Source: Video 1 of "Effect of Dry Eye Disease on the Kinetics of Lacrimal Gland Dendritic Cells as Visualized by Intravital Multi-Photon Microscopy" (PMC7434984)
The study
The authors set up intravital multiphoton imaging of the exposed, temperature-controlled lacrimal gland of living, anaesthetised female mice, and use it to examine the shape and movement of conventional dendritic cells in untreated mice and in mice kept in dry, moving air to induce dry eye disease.

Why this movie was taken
It is the untreated (naive) control. The mouse is CD11c-YFP x Thy1-YFP; this cross carries YFP in CD11c+ dendritic cells and Thy1+ neurons, and the caption assigns the yellow to dendritic cells. Blue is second harmonic generation from collagen. White spots are not explained. The movie opens with a title card, then a single 3D-rendered view. Stacks with 3 µm sections were taken every 30-60 s (exact interval for this movie not given); the printed clock reads 0:33:35 at the end. The 'Time' colour bar is not explained. Scale bar 50 µm.

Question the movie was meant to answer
What do the YFP-positive cells look like in the untreated lacrimal gland, and how, if at all, do they move or change shape over about half an hour?

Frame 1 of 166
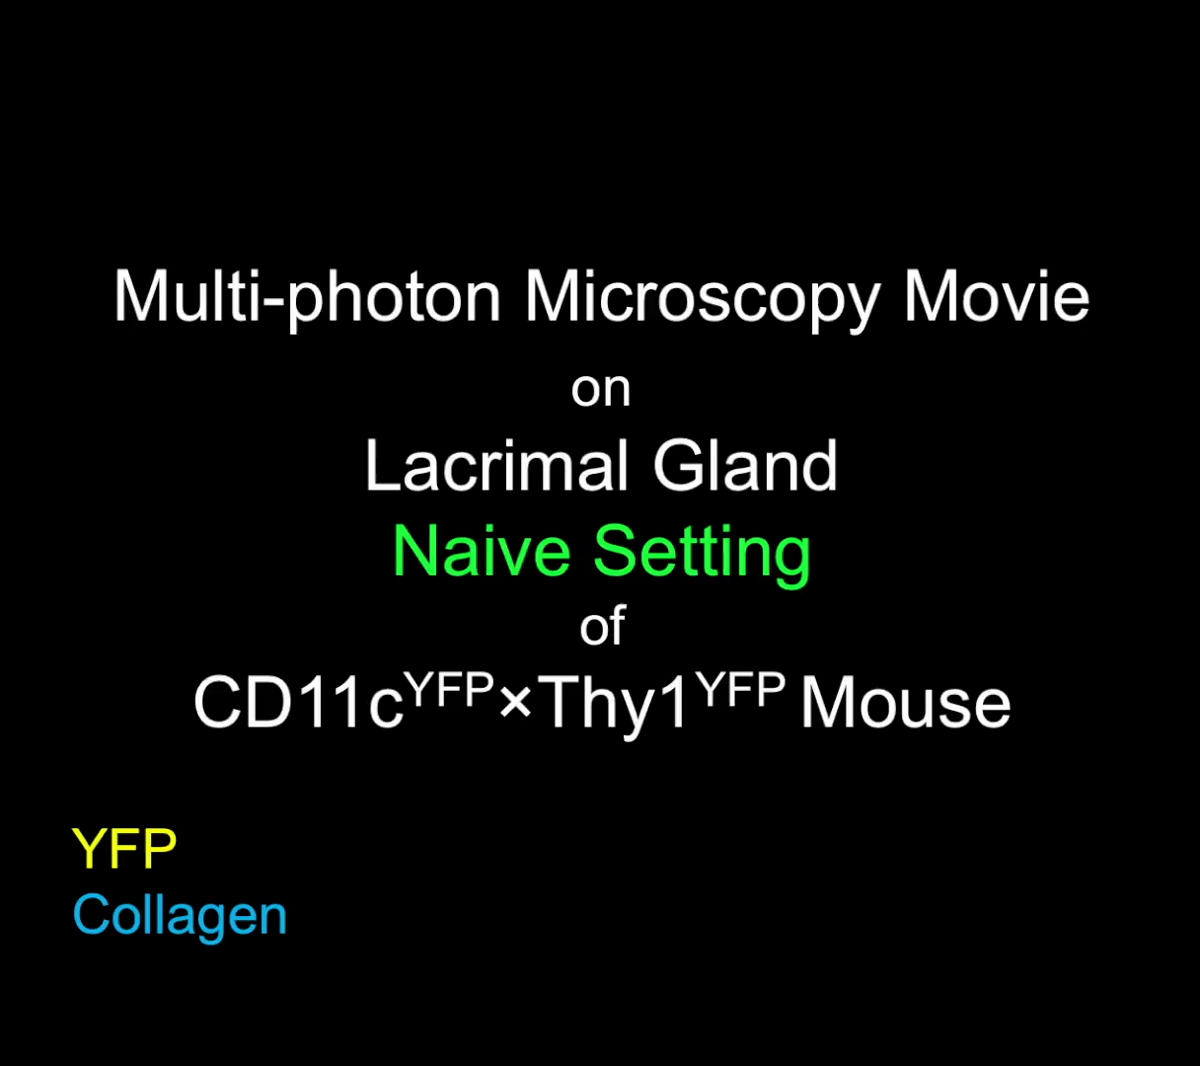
The lacrimal gland makes the watery part of the tear film: acinar cells secrete fluid and proteins into ducts, driven largely by parasympathetic nerves, while a collagen-bearing stroma holds the acini, vessels and nerves together. Dendritic cells live in that stroma and around the epithelium. How they behave at rest depends on the tissue: in naive mouse skin, epidermal Langerhans cells are sessile, while dermal dendritic cells crawl at about 3.7 µm/min (PMC2583051). So neither stillness nor crawling can be assumed here. Inflammation can change their number, shape and speed, which is why an untreated gland is needed as the baseline for dry eye.

This experiment asks how dendritic cells look and behave over about half an hour in a living, naive gland. YFP reports cells with an active CD11c or Thy1 transgene, so it could mark dendritic cells or nerve fibres; branched, separate bodies would favour the former, long continuous fibres the latter. CD11c is also carried by some gland macrophages (PMC8766464, salivary glands), so YFP alone does not settle identity. Second harmonic signal from fibrillar collagen gives a matrix landmark against which true migration can be told from tissue drift.

No tissue is visible yet: the opening card only declares the naive setting and the mouse cross, so the gland's actual state remains to be seen.

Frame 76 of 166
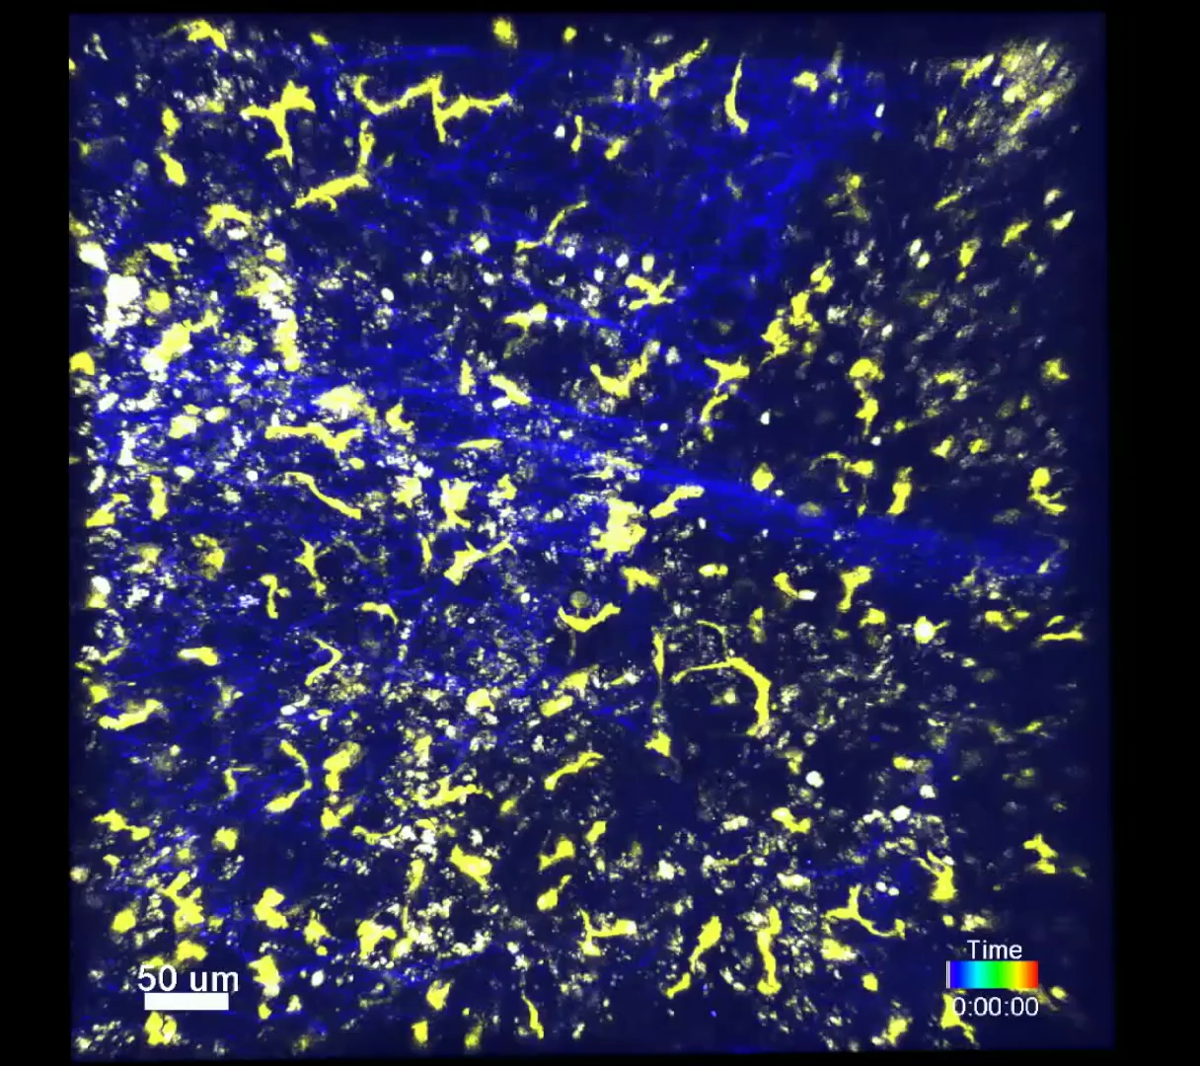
The untreated gland already holds a dense network of resident YFP-positive cells before any dry-eye challenge. The clock reads zero, so this is a starting state and says nothing yet about movement. Well over a hundred separate bodies are spread through the tissue. A typical body is about 15–20 µm long and roughly a third measure 20–40 µm; some are compact, others elongated or with a few blunt branches, and the longest reach roughly 60 µm or more. Separate, branched bodies with no long continuous fibres favour dendritic cells over Thy1-positive nerves, though macrophages remain possible.

Several cells bend into arcs, probably because they fit the narrow stroma around rounded acini or ducts, where processes could sample epithelium and interstitial fluid; the epithelium itself is unlabelled. Collagen forms a fine meshwork and a thicker strand crossing the gland, perhaps capsule or septum, with YFP-positive cells both near it and away from it. The clustered white granules are unexplained; autofluorescent acinar or phagocyte contents are one guess, so they should not be counted as dendritic cells.

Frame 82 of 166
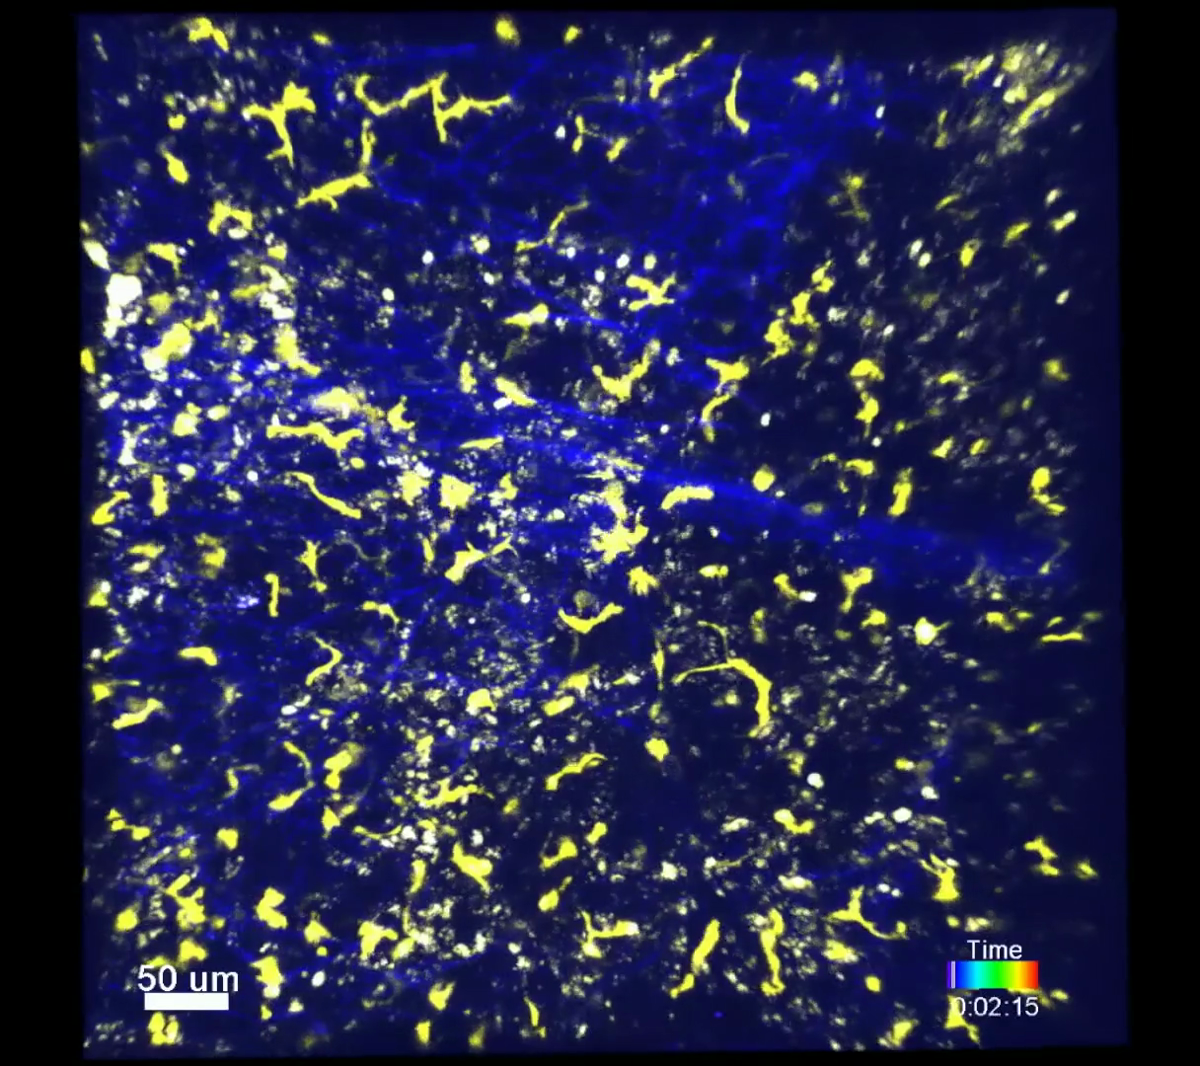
Over the first 2 min 15 s, sampled every 45 s, the resident YFP-positive cells mostly hold their places and reshape locally, as expected of sentinels probing nearby tissue. The long arched cells and most branched ones keep both position and outline, and the collagen strand stays put beside them, so whole-tissue drift explains little here.

A minority remodel. Below the strand, a compact body loses the thin, faint link to its elongated neighbour, as if a process were withdrawn, though a process slipping out of the sampled depth would look similar. Another cell nearby turns from a blunt shape into one with several short projections. A cell against the strand goes from slanted to arched and advances perhaps 5 µm, a hint of crawling.

Such changes within minutes are probably driven by actin growth at protrusions and myosin-powered retraction, neither labelled here. Two minutes is too short to separate slow migration from probing in place.

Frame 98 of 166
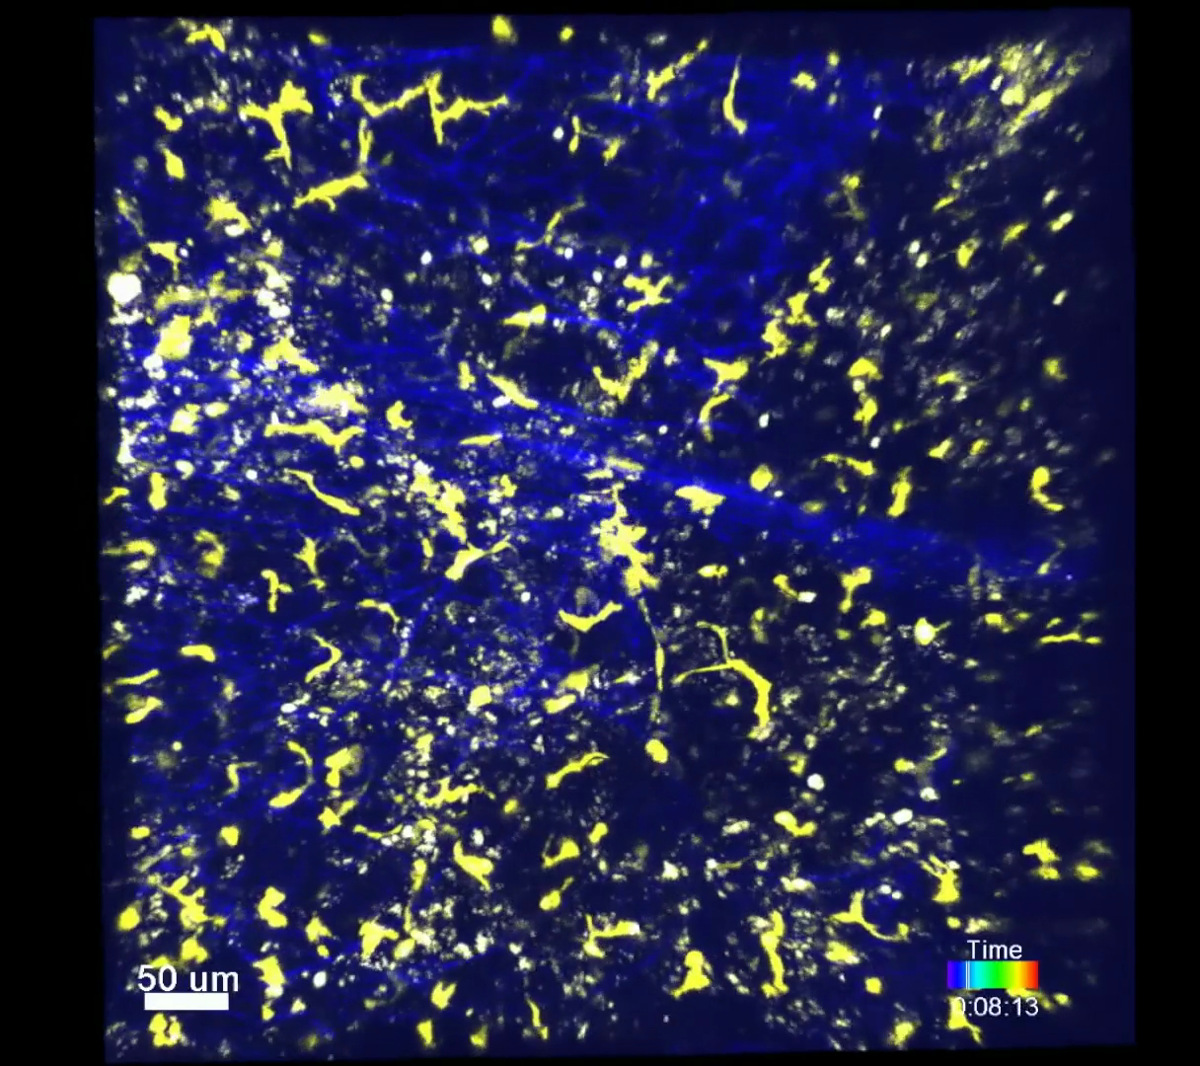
Most resident YFP-positive cells still hold their posts, while a minority remodel strongly, so by eight minutes the resting gland looks like a stationary network with local activity rather than a migrating population. Branched cells near the collagen meshwork scarcely change.

Near the lower margin, a slanted, rod-like cell draws its upper end down by nearly 20 µm and gathers around a small body at its lower tip, probably through actomyosin contraction. Another small rod grows a side branch. A compact body below the strand stretches into an irregular diagonal shape toward a branched neighbour and, from about 6 min, meets a separate body on its other side, though overlap in depth could look the same. The cell against the strand shifts about 8 µm farther along it and becomes blunter, a little over 1 µm/min, consistent with slow crawling.

The link that seemed lost below the strand is restored as a slender, spindle-shaped cell sends a thin process up toward its blunt neighbour. Reversible probing fits this better than permanent withdrawal, although changing depth could contribute. Cells vanishing at one margin are cut off by the shifting imaged volume, not emigrating.

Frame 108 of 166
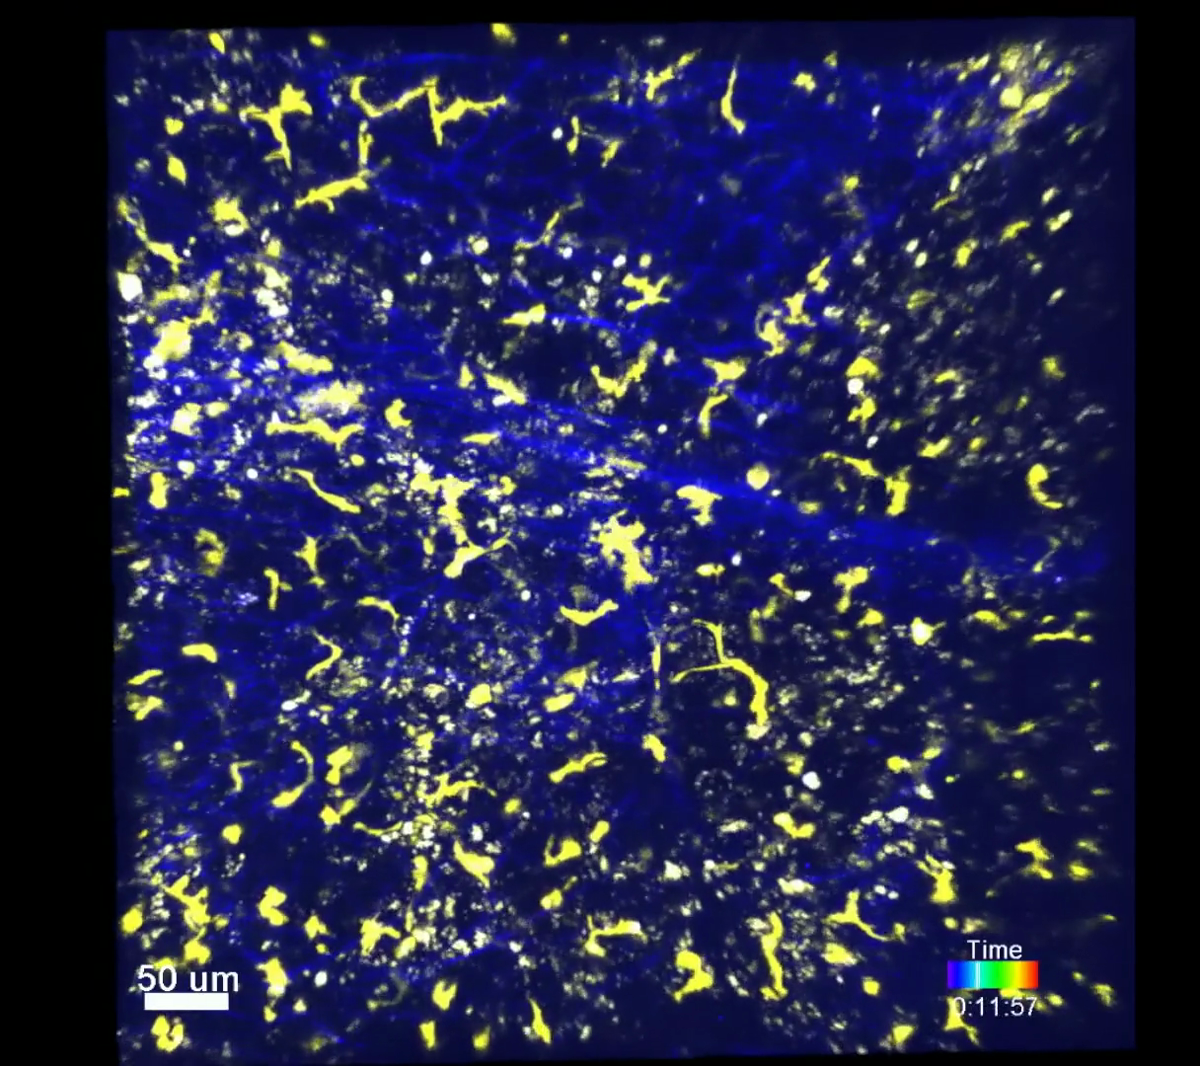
The naive gland's YFP-positive cells keep probing from fixed posts: over the next 3 min 44 s the long arched cells and the branched cells near the collagen meshwork barely change, while a few neighbours reshape.

The irregular cell below the collagen strand broadens at its upper end and stays joined to the separate body beside it, so the pair now looks like a T with a thick stem toward the branched neighbour. Because that neighbouring body was there from the start, the T is better read as two cells meeting than as one new protrusion, and overlap in depth leaves true contact unproven on both sides. Farther up, another cell gradually lengthens by roughly 10 µm along one side, probably by actin-driven extension.

The cell against the strand stops advancing and sends a blunt projection away from the collagen, so its earlier slow crawl looks like a brief bout rather than sustained migration. The spindle-shaped cell below reaches its greatest visible length, about 70 µm, near 9:42 and then its thin upper process fades again; the large cell above it loses its upper extension. Both fit reversible process dynamics or changing depth.

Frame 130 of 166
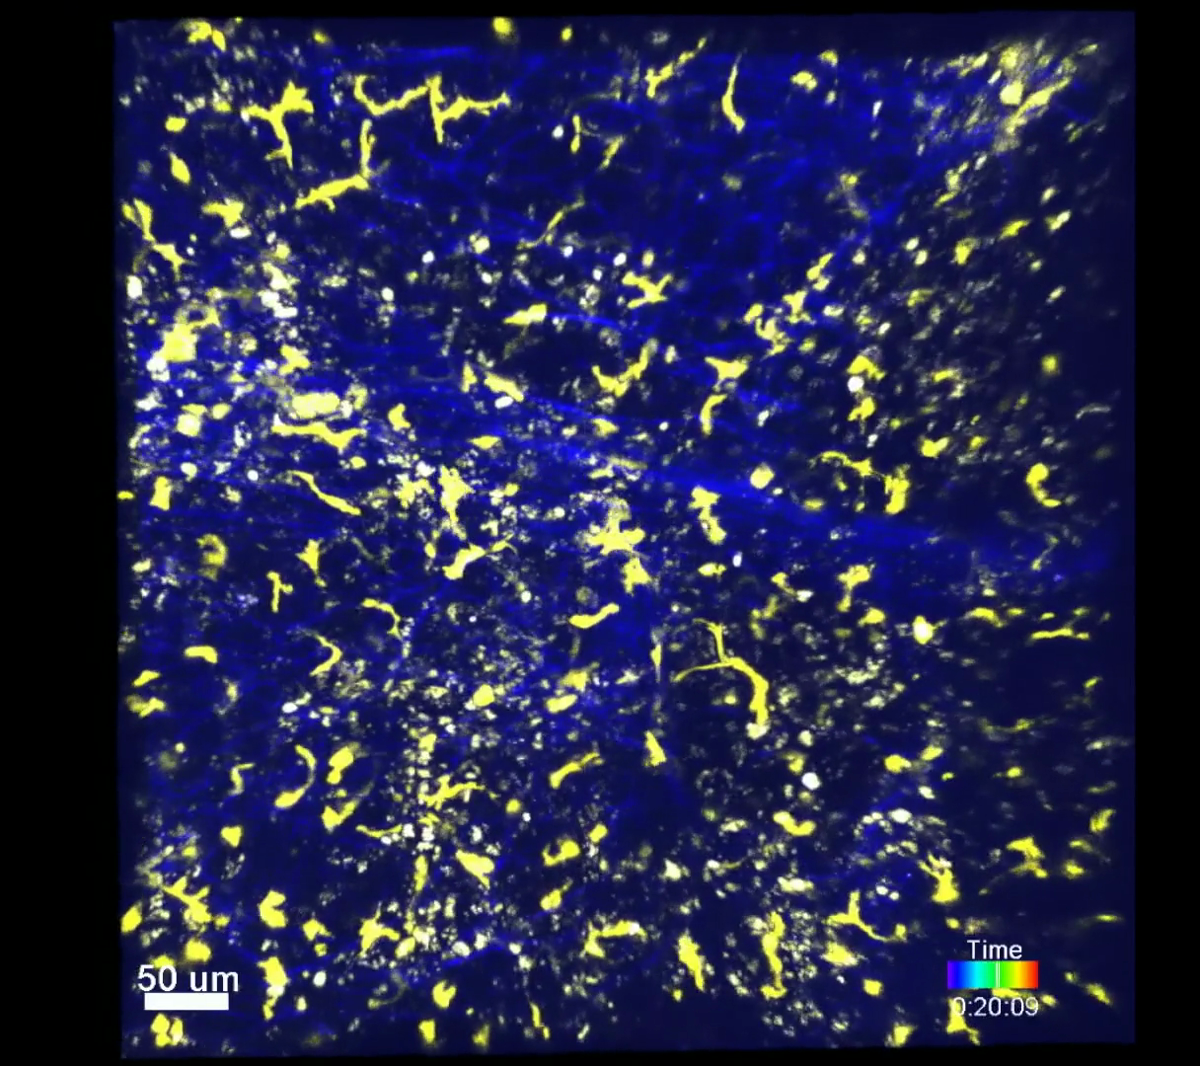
Over the next 8 min the naive gland's YFP-positive network stays in place, with the long arched cell and the branched cells in the collagen meshwork almost unchanged, while the same kind of local remodelling continues in a minority.

The cell against the collagen strand now stretches away from it, its far end advancing roughly 10 µm, so its earlier blunt projection was probably the start of a turn in protrusion direction. The large cell farther below resolves into a star-shaped part and a nearly separate compact body; these could be two cells moving apart, or one whose bridge has thinned. The arc-shaped cell beneath loses one arm, probably by actomyosin retraction.

The T-shaped pair comes apart by 14:56, when a gap opens between the irregular cell and the body beside it, so any contact lasted only minutes; the link to the branched neighbour narrows too. Near the lower margin, the rod-like cell lets go of the small body at its lower tip by about 19:24 and draws back upward, leaving a fragment about 6 µm across. Above the strand, a hazy body becomes compact and sharply outlined after 17:10, perhaps by contracting, though movement in depth could look the same.

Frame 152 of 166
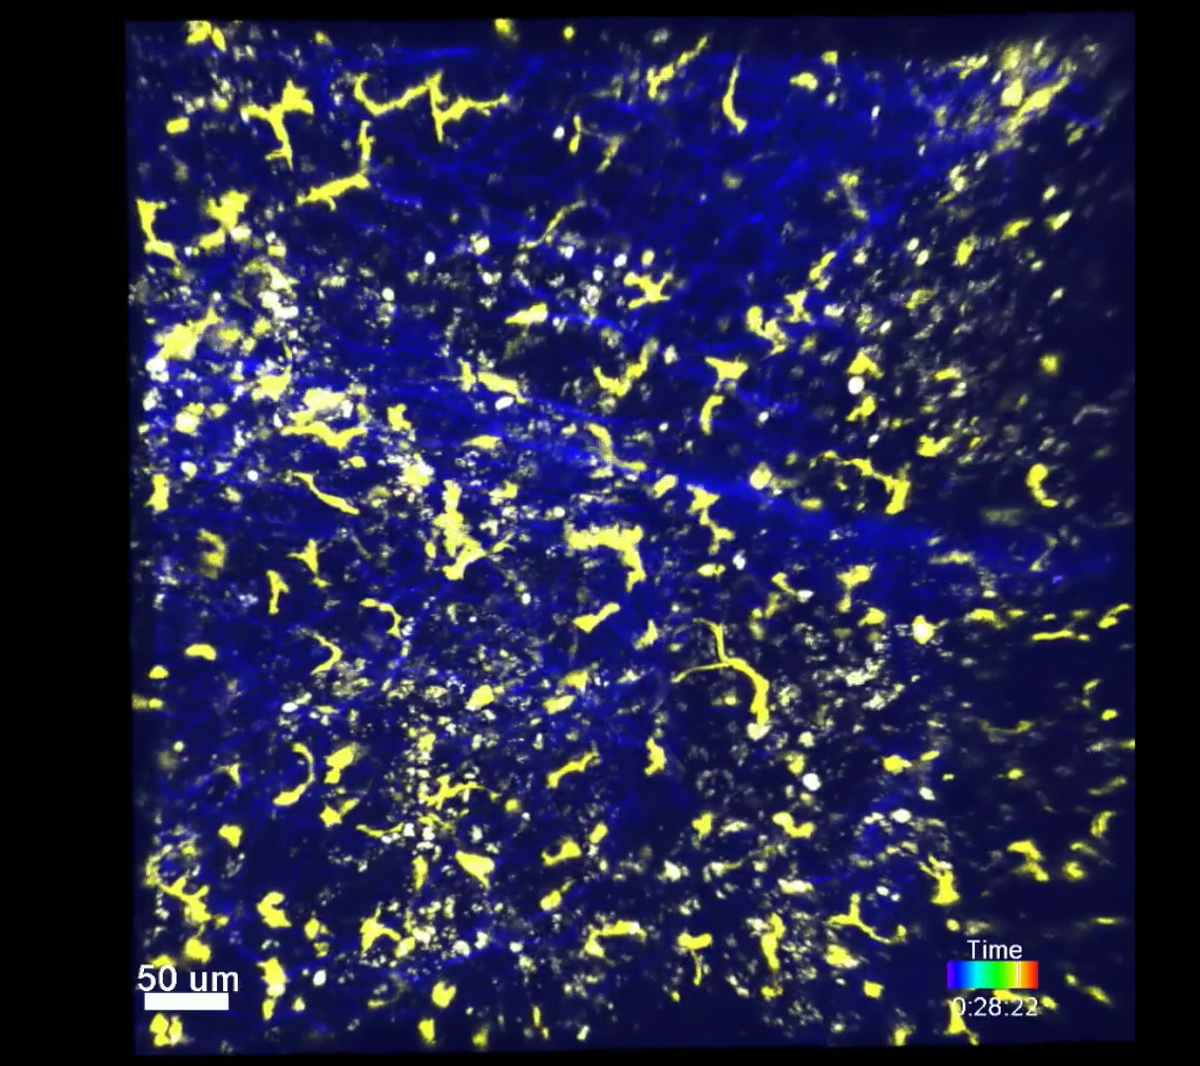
At 28 min most of the naive gland's YFP-positive cells still reshape far more than they relocate, but one small cell now plainly migrates through the network. A dim spot above the collagen strand from about 23:09 brightens into a compact cell 10–14 µm long, probably by rising into the sampled depth. It then crosses the strand in projection, covering about 18 µm between 25:22 and 28:22, or 6 µm/min. That is within the range of amoeboid leukocyte crawling, and stable neighbours rule out drift.

The slender spindle-shaped cell below the strand withdraws its long processes and becomes a compact, blunt-lobed cell by about 24:37, shifting roughly 13 µm. A shapeless faint spot nearer the lower margin also brightens in place into a full cell, again suggesting movement in depth.

Below the strand, the star-shaped part and compact body become one broad arch by about 25:22, and the arch persists; one cell with a thinned bridge fits, although overlap remains possible. The irregular cell's stem thickens again toward its branched neighbour. Near the lower margin, the former rod becomes a thin stem with a broad head. Among the white granules, a compact body shifts roughly 15–20 µm by 22:24, then stops, though a neighbour changing depth could mimic it.

